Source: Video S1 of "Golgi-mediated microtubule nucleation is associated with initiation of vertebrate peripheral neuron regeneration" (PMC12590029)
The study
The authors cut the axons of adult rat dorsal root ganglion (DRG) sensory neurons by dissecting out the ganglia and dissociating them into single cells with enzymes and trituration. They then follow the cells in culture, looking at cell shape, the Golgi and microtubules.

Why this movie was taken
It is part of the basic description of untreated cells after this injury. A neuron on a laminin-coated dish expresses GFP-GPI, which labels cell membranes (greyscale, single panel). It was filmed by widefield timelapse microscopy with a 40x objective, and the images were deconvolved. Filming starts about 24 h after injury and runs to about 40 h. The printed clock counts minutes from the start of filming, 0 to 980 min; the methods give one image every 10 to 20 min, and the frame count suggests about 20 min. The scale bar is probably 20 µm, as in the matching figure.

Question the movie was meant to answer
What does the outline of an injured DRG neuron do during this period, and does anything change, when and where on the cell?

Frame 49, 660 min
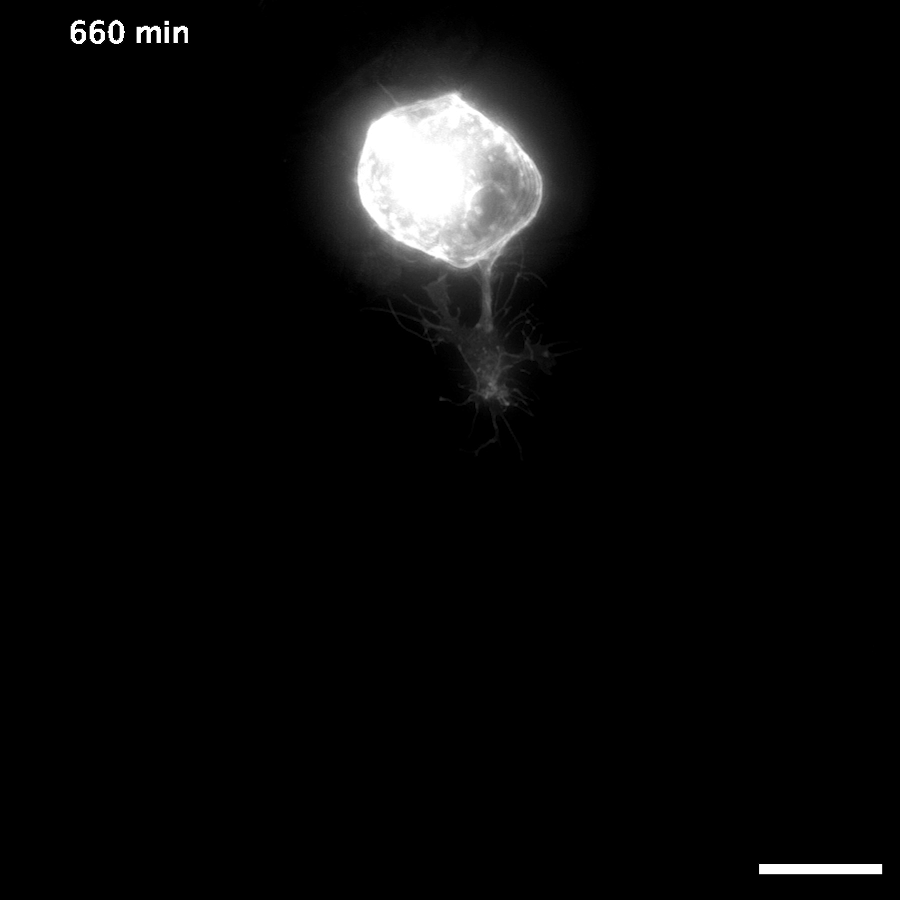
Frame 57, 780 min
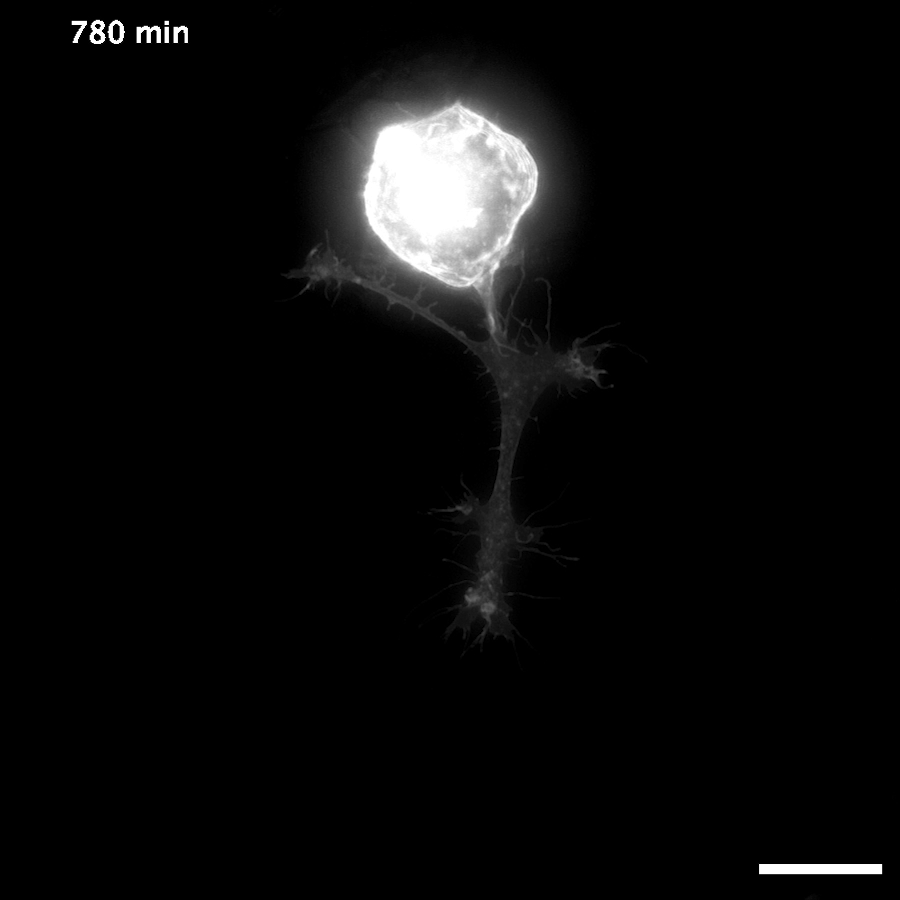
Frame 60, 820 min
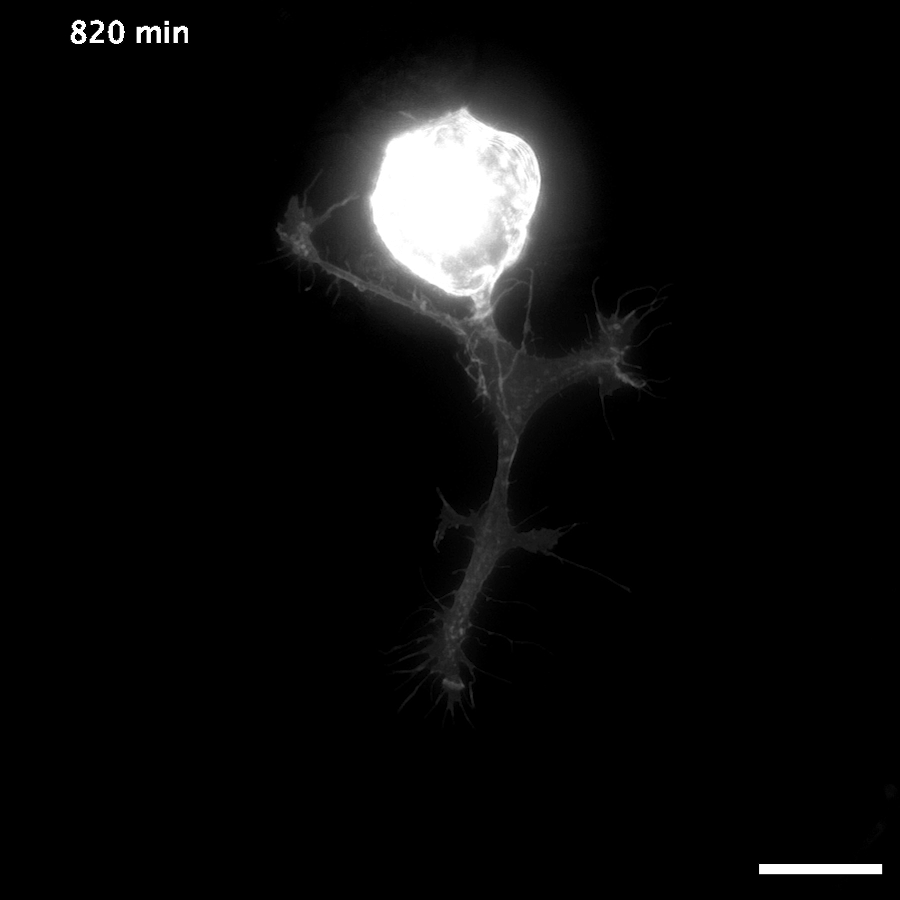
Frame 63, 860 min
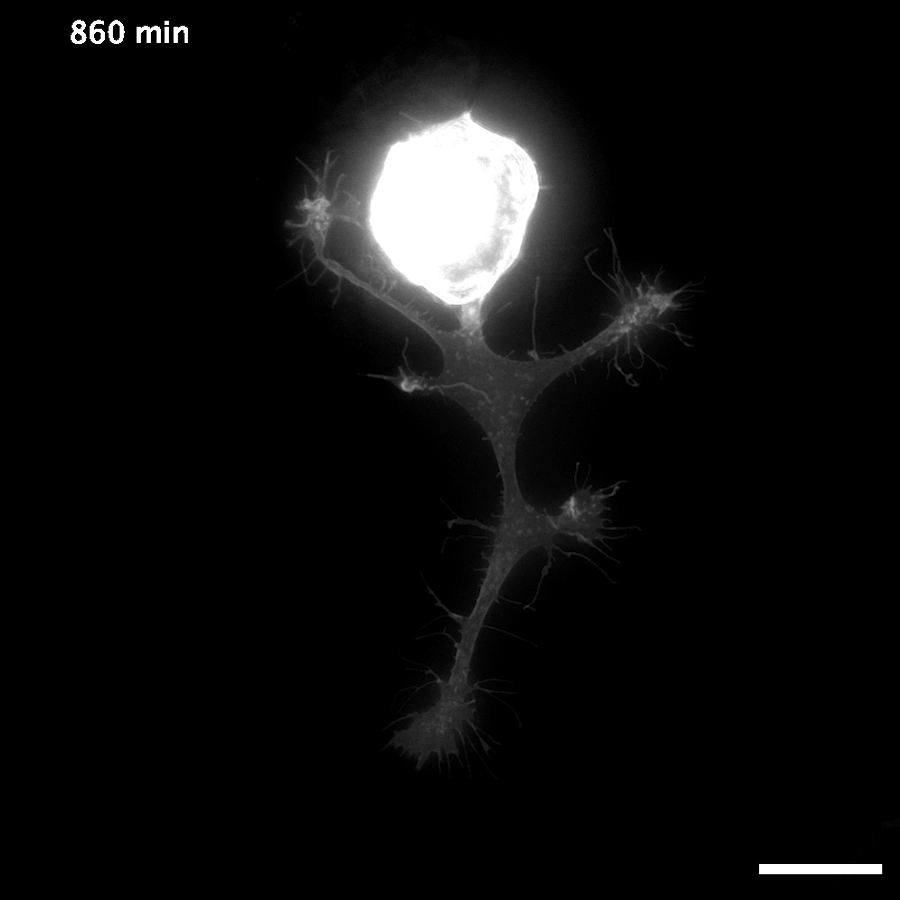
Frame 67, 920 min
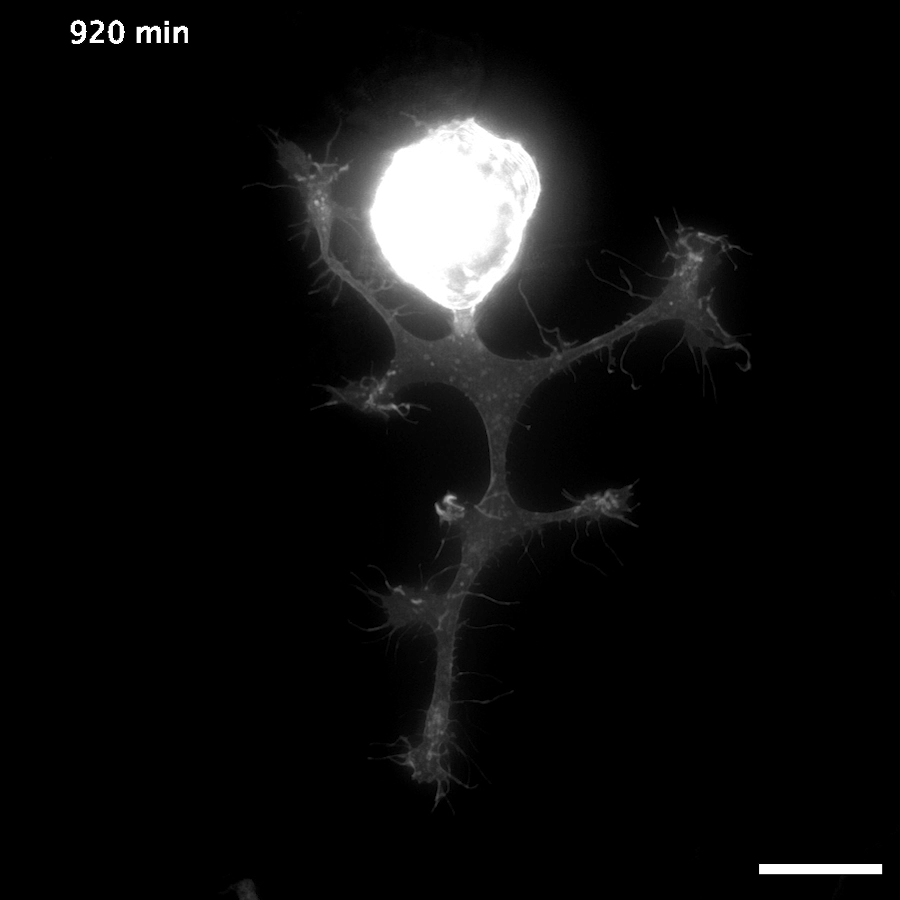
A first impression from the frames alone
The neuron reaches a one-stem, branched layout by splitting its first growth cone, with no bipolar stage seen. Seen: one neurite leaves the soma (560-600 min). Its growth cone spreads into lobes (640-660 min); one lobe is left behind and becomes a branch while the main front advances. A second proximal branch buds from the shaft at 720-740 min, and all later growth passes through one stem. Established: developing DRG neurons usually become pseudounipolar from a bipolar form whose two processes come together into a stem that then lengthens. Inference: an injured adult neuron may restore a single stem by another route, early branching of one neurite. This stem shortens rather than lengthens, and three or more branches compete, so the match to pseudounipolar form is only partial.

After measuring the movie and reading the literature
A single nerve stem shortens after branching
In one filmed rat sensory neuron, a single regrowing stem branched at its tip and then shortened as the cell body moved towards the branch point, and a later picture of the same cell in the paper shows several branches seeming to leave the cell body directly.

What could not be tested comes first: drift after frame 50 (registration failed on the halo), pixel measurement of the paper's 36 h panel, and any cause of soma movement. The account concerns one cell, with four other movies for comparison.

The first reader saw a real sequence. After a quiet period one neurite leaves the lower right of the soma (frames 41-46). Between frames 46 and 47 a lobe spreads from the rear of the growth cone; at frame 49 both share one narrow neck, and by frames 50-53 the lobe is a branch with its own cone. A right branch buds from the shaft at frames 53-54, and the two roots later merge in a webbed node. No second primary neurite is seen, within the limits of the bright halo. Repeated frames leave about 50 time points.

The pseudounipolar interpretation is not supported. The stem shrinks from about 10 um at frame 50 to about 4 um from frame 66, read by eye, while the node wanders within about 4 um. The soma centroid moves about 7.5 um towards it. Part of the base shift may be brightening, since thresholded area also grows. Figure 1A shows what looks like the same cell after the movie ends: at 36 h a left branch, a small left process, a right branch and the trunk appear to start at or close to the soma, and the arbor is not pruned to two. A short stem remnant cannot be excluded.

Other movies: the cone split repeats in the one other cell whose main neurite's start was filmed (mmc7, frames 43-46), so 2 of 2 in all. The one-stem layout is found in 0 of 4 other cells. Against a general rule, stem shortening is seen in 0 of 2 other cells with clear stems: mmc10 keeps its stems through 48-64 h, and mmc7 keeps one to its last frame.

The paper counts 14/31 cells with a dominant extension and 7/31 pseudo-unipolar, citing this movie beside both, so this cell's class is unclear. It does not describe the route in the passages read. The nearest paper opened, PMC11850000, shows embryonic DRG neurons lengthening a stem over weeks and notes that cultured DRG neurons usually make several ramified neurites. Left as new: a stem shortening in one adult injured cell.

Caution: figure times and movie clock differ about twofold, so rates should not be taken from this movie.

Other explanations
1. Direct route back to pseudounipolar form without a bipolar stage (about 10% for this cell). For: one stem at frames 47-60; the paper's 7/31, citing Fig 1A/Video S1. Against: stem shortens, more than two branches persist, and little or no stem is visible at 36 h. Untested in the other cells of the paper's count.
2. The first branch is a side bud just behind the cone rather than a split (about 25%; compatible with the main reading). For: the lobe starts at the rear of the cone. Against: both lobes share one fan on one neck at frame 49.
3. Two neurites that merged (under 5%). Against: the left lobe joins the cone, not the soma, frames 47-51.
4. Stem shortening is mainly brightness growth, focus or drift (about 15%). For: area and saturation rise; drift test failed after frame 50. Against: the soma outline approaches the node in the locally normalised images.

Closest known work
Nearest opened: PMC11850000 (eLife 2025, passages read). Embryonic rat DRG neurons with glia go from bipolar to bell-shaped to pseudo-unipolar by 21 days in vitro; the stem lengthens, with cell-body displacement while the stem base stays relatively stable. It also says developing or adult DRG neurons in vitro typically make multiple, highly ramified neurites. Same: soma movement changes stem length. Differs: one adult injured neuron, hours, soma moves towards the node and the stem shortens. What is left as new is only that opposite direction, in 1 cell.
PMC12590029 (source, opened): same cell in Fig 1A; counts outcomes, not the route.
PMC3549987 (not opened, abstract): zebrafish motor axons make first branches by growth-cone bifurcation and later ones by collateral branching, the same order as here.
PMC5983660, PMC6166100 (not opened, abstracts): CNP/Npr2/cGKI-dependent bifurcation of developing DRG axons, a different branch point.

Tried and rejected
Automatic stem tracing: usable at frames 49-56, then spoiled by halo and webbing, so stem length is by eye. Phase correlation for drift failed after frame 50. Lowest-point tracking rises from y 398 (frame 47) to 792 (frame 64), then stays at 786-806; it was not turned into a speed because clock and figure disagree twofold. Correction to the first version: eight searches, not seven; the tip track was not clipped; other-movie stem persistence (0 of 2 for loss) is now counted against the novel case.

